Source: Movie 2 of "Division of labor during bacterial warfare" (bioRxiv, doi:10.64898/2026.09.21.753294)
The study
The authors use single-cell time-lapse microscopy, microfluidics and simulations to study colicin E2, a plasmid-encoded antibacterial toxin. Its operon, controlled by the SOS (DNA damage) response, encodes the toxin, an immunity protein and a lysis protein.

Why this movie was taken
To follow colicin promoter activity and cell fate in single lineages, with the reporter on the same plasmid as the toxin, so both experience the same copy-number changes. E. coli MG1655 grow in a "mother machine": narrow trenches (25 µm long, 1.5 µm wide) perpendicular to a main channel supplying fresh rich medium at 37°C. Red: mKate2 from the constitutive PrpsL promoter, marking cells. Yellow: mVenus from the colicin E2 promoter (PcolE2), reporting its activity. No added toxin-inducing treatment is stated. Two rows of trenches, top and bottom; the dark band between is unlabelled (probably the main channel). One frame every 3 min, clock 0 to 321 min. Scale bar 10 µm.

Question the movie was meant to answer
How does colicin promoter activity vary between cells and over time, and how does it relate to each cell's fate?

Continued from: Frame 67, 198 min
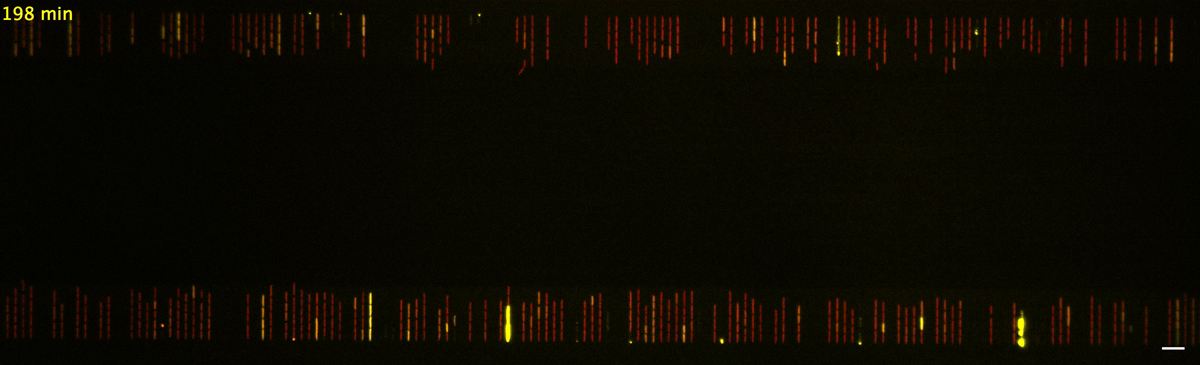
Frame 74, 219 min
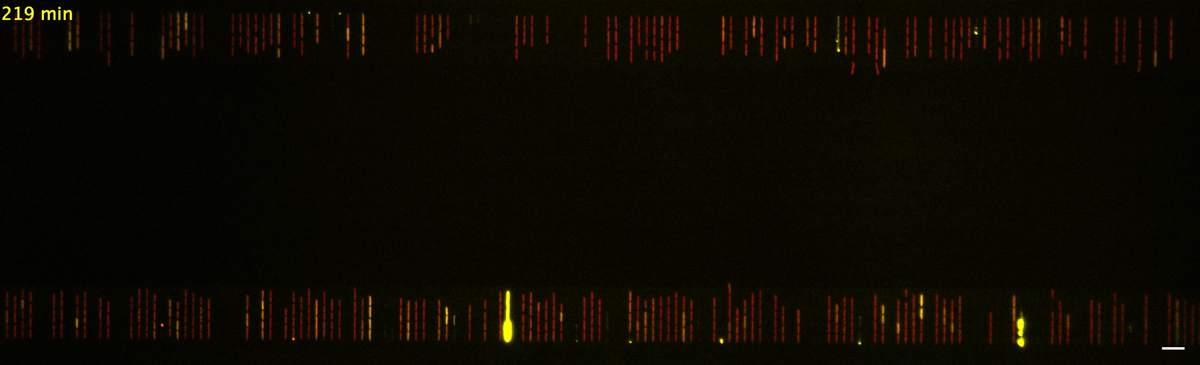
The two sisters of the strong lower-row closed-end induction part ways. The closed-end cell keeps accumulating mVenus but stops elongating: its saturated stretch stays at about 8–9 µm from roughly 207 min. The sister ahead, which forms the narrower-looking stalk, goes on growing toward the channel and pushes out the last dim relative by 213. Glare makes the closed-end cell look swollen, so the step between them mainly marks unequal mVenus loads. Stalled growth under very high expression was also seen in the earlier producers before they burst. At roughly 50 min past onset this one has not collapsed.

The closed-end lineage noticed at 159 min shows the opposite fate: its separate cells lose mVenus clearly by 213–219, to less than half their peak. Promoter activity has probably fallen, letting growth dilute the reporter, so a strong but transient induction can be survived. Nearby, a bright mid-trench cell lengthens, divides by 219 and dims slightly while moving toward the mouth.

The lower-row ghost hardly changes, while the upper-row remnant dwindles to spots.

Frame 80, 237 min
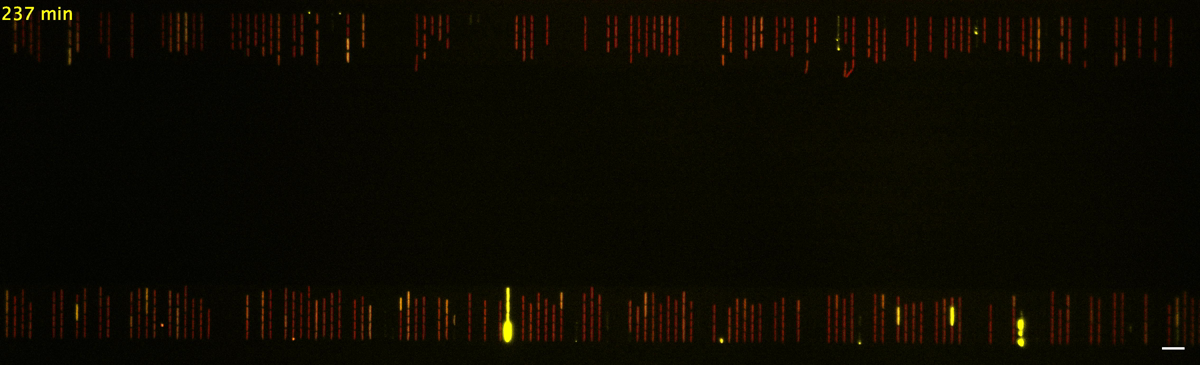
The fates of the two sisters keep diverging at the strong lower-row closed end. The outer sister's line grows and divides while still rich in mVenus: its stalk lengthens until 225 min, then by 228 parts at a clear gap, with the outer piece bending into the flow and gone by 231. The smooth, rounded ends favour a completed septum over rupture. What remains reaches the trench mouth again by 237, with faint further constrictions along it, so this line is still proliferating.

The closed-end sister does the opposite. It persists without collapse at roughly 70 min past onset, but it neither elongates nor divides, and its glare has levelled off. A cell that has stopped growing cannot dilute its lysis protein, which may be what commits it. It is now inside the 60–90 min window in which the earlier producers lysed.

Two more lower-row cells induce in mid-trench. One rises from about 219 min and is near saturation by 234; the other has been climbing more slowly since the late 210s. Their neighbours stay dim. Another bright, already fading cell is carried to its trench mouth and disappears by 234, probably washed out. The lower-row ghost hardly changes.

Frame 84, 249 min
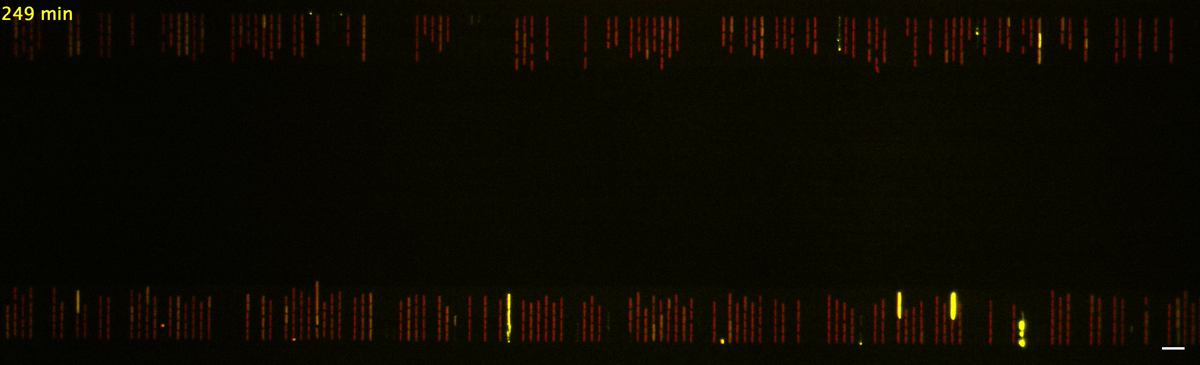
The closed-end lower-row producer lyses about 80 min after its promoter fired, within the 60–90 min delay of the earlier ones. Its broad, saturated part holds through 243 min, shrinks by 246, and by 249 is a thin, ragged residue, probably a leaky ghost. Its depth argues against washout.

The mVenus-rich cells ahead of it stay bright and smooth-edged. They descend from the sister that kept growing, so relatives from one induction can have different fates, perhaps because they carry different amounts of plasmid or lysis protein, or because continued growth dilutes it. A gap in the stalk at 240 min fits further division; its outer piece is gone by 246, probably washed out. Neighbouring lineages look unchanged.

Both recently induced mid-trench lower-row cells brighten, lengthen to roughly 11 µm and approach their mouths, so washout may pre-empt lysis. In the upper row, another cell strengthens from 240 min and is bright by 249, probably a new induction. The older lower-row ghost barely changes.

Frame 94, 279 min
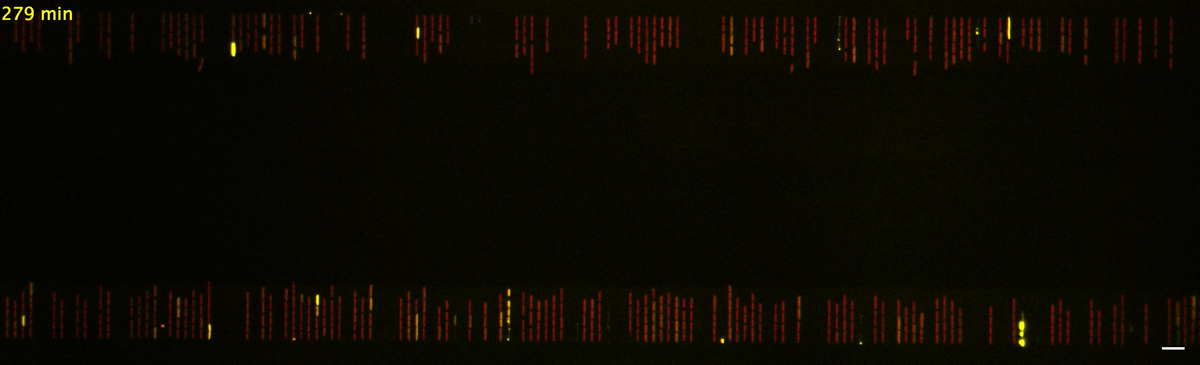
The relatives of the lysed closed-end producer survive their induction. Their mVenus-rich line resolves into separate cells by 258 min, and these keep dividing while the reporter falls to roughly half by 279. They do not re-fire although they sit directly beside the ghost. Promoter activity has probably fallen, letting growth dilute stable mVenus, so inheriting a strong induction does not guarantee lysis. Scattered bright specks remain of the ghost.

Position in the trench pre-empts fate for the two intense mid-trench lower-row producers. One is gone by 255 min; the other, still a smooth rod, reaches into the channel at 255 and vanishes by 258. Both had been on for only about 35–40 min, well short of the 60–90 min lysis delay, and neither left residue, so washout is likelier; dim relatives remain behind both.

New inductions continue without added inducer. An upper-row closed-end cell strengthens from 255–258 min, and a short upper-row cell becomes intense by 270, followed by another by 279. Lower-row cells also switch on, including one at a closed end behind a long, dim filament. A low-mVenus filament bends into the flow at 258 and is lost. The older ghost barely changes.

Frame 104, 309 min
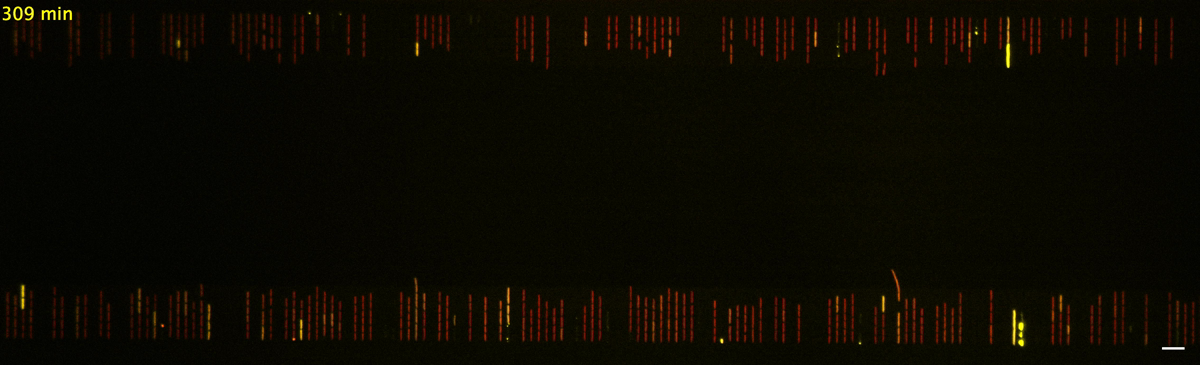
The upper-row closed-end lineage divides early in its induction, and its members then drift apart. A septum is visible by about 282 min, some 25–30 min after firing, between cells of similar mVenus. By 303 the outer cell has become intense while the inner ones, which have divided again, are much dimmer. The inequality therefore grows after division rather than arising all at once, as if promoter activity continues in one sister and falls in the other. Unequal plasmid content or persisting DNA damage could cause this. The outer cell reaches the mouth by 309, where washout may pre-empt lysis, while its dimmer sisters keep the closed end.

The other bright upper-row cell also elongates, shows a gap by 303 and leaves only a dimmer piece by 309, consistent with division and loss of its outer part. Two further bright cells, one per row, disappear near their mouths by 285 and 288 min, probably washed out.

In the trench beside the old lower-row ghost, a closed-end cell fires from about 282–285, shows a constriction by 294, and forms a bright stretch of roughly 16 µm by 309. Another lower-row lineage extends a moderate-mVenus filament into the flow, suggesting delayed division without maximal colicin expression. The ghost persists.

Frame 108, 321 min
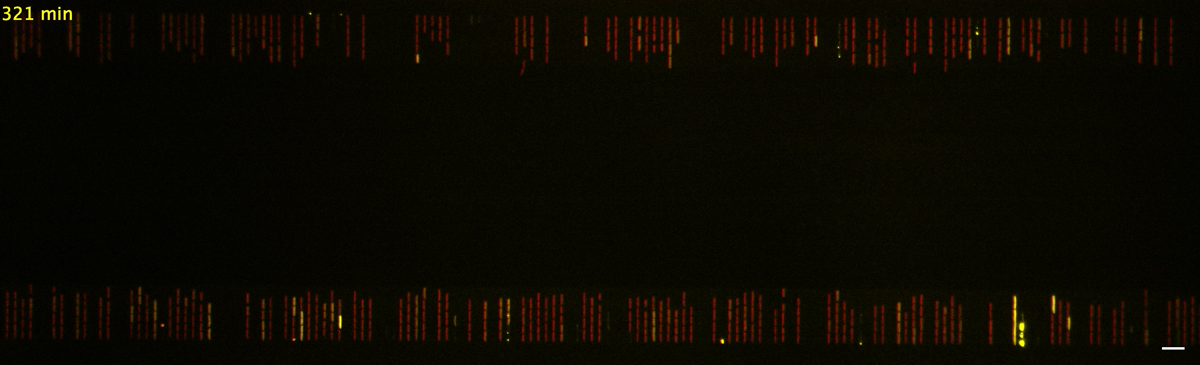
The intense upper-row producer leaves its trench before lysis can be tested. It is still a smooth rod, pushed farther beyond the mouth, at 312 min, then is gone by 315, about an hour after its lineage fired. Washout is likelier than rupture, and its dimmer sisters stay and grow toward the mouth with fading mVenus, consistent with dilution and survival.

The lower-row closed-end lineage beside the old ghost extends from roughly 16 to 22 µm. Gaps in its outer part show that it has divided into several cells, and its mVenus levels off and then starts to fall. It looks like another induction being survived by division, though its fate is open as the movie ends.

A short mid-trench lower-row cell rises from 312 min and is intense by 321, a new induction, and another lower-row cell brightens near its mouth. Two bright cells, one per row, and two filaments disappear at or beyond their mouths, probably washed out. Across the movie, sporadic firing leads to delayed lysis, dilution or washout, so strong promoter activity raises the risk of lysis without fixing the fate of every descendant.

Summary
In these *E. coli* lineages, LexA normally represses the colicin E2 operon. DNA damage relieves that repression, so the cell makes toxin, immunity and lysis proteins. At 0 min most cells carry little mVenus. Without added inducer, single cells then fire sporadically throughout the movie (about 40 clear firings in some 200 trenches) while trench-mates stay dim, probably after spontaneous SOS events, with plasmid copy number possibly amplifying the response. Producers keep growing at first, and most divide. Four closed-end producers collapse at 108–114, 144–147, 165–168 and 243–249 min, roughly 60–90 min after firing. They accumulate far more mVenus than the survivors, and their elongation slows or stops before they burst. Lysis is the best explanation, because washout is unlikely so deep in a trench and mVenus-rich, mKate2-free ghosts remain. Three of these trenches end up with no living cells, because the growing producer, or a later washout, has removed every relative. Other lineages survive, diluting mVenus as they divide. Many bright cells near trench mouths simply vanish, probably into the flow.

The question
The movie answers this partly. Promoter activity varies widely: most cells stay dim, some reach intermediate levels, and a few saturate within about 10–30 min. Extreme, sustained accumulation precedes delayed lysis (first: 45–48 to 114 min; second: 66 to 147; third: 75–78 to 168; fourth: about 165 to 249). Strong but transient inductions are survived by division and dilution, as in two lower-row closed-end lineages (firing at 120 and 150 min) and in the relatives of the fourth producer (249 to 321). High activity therefore raises lysis risk without fixing fate. Washout removes many producers before 60 min, saturation hides peak levels, and mVenus reports accumulated protein and plasmid dosage as well as promoter activity.

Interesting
Lysis lags firing by 60–90 min, two to three doublings of dim cells (about 27 min each), although the doomed cells slow down. In other work CsrA blocks translation of the colicin E2 lysis gene and sets the delay to release [PMC5916893], and release follows lysis-gene expression rather than a fixed colicin level [PMC4353708]. Slowed growth could help lysis protein accumulate by reducing dilution. I am fairly confident of the delay and the slowing, from four cells, but not of the cause. Tagging lysis protein and altering CsrA binding would test it.

Sisters of one induction can differ in fate. The fourth producer separated from its sister by about 177 min with similar mVenus; from about 195 it pulled ahead, stopped elongating and lysed, while the sister's line divided and faded. Unequal plasmid number or persisting damage is possible; confidence is moderate. Labelling plasmids and pairing sisters with an unsaturated reporter would test it.

One lysis may have switched on a neighbour. The relative beside the first ghost was dim at 123 min, began firing about 15 min after the rupture, and grew into a filament before it was lost by 162. At the movie's overall firing rate, a given trench would fire in such a half hour only about 2% of the time. Released colicin damaging an immune cell's DNA just enough to induce SOS would explain it, but this is a single case, and relatives beside the fourth ghost did not re-fire. Confidence is low to moderate. A nuclease-dead colicin producer as neighbour would test it.

Ghosts drain in two phases: most mVenus goes within 3–6 min, then bright knobs or specks persist to the end of the movie in all four. Trapped or aggregated protein is likely; tagged colicin would show whether toxin is retained too.

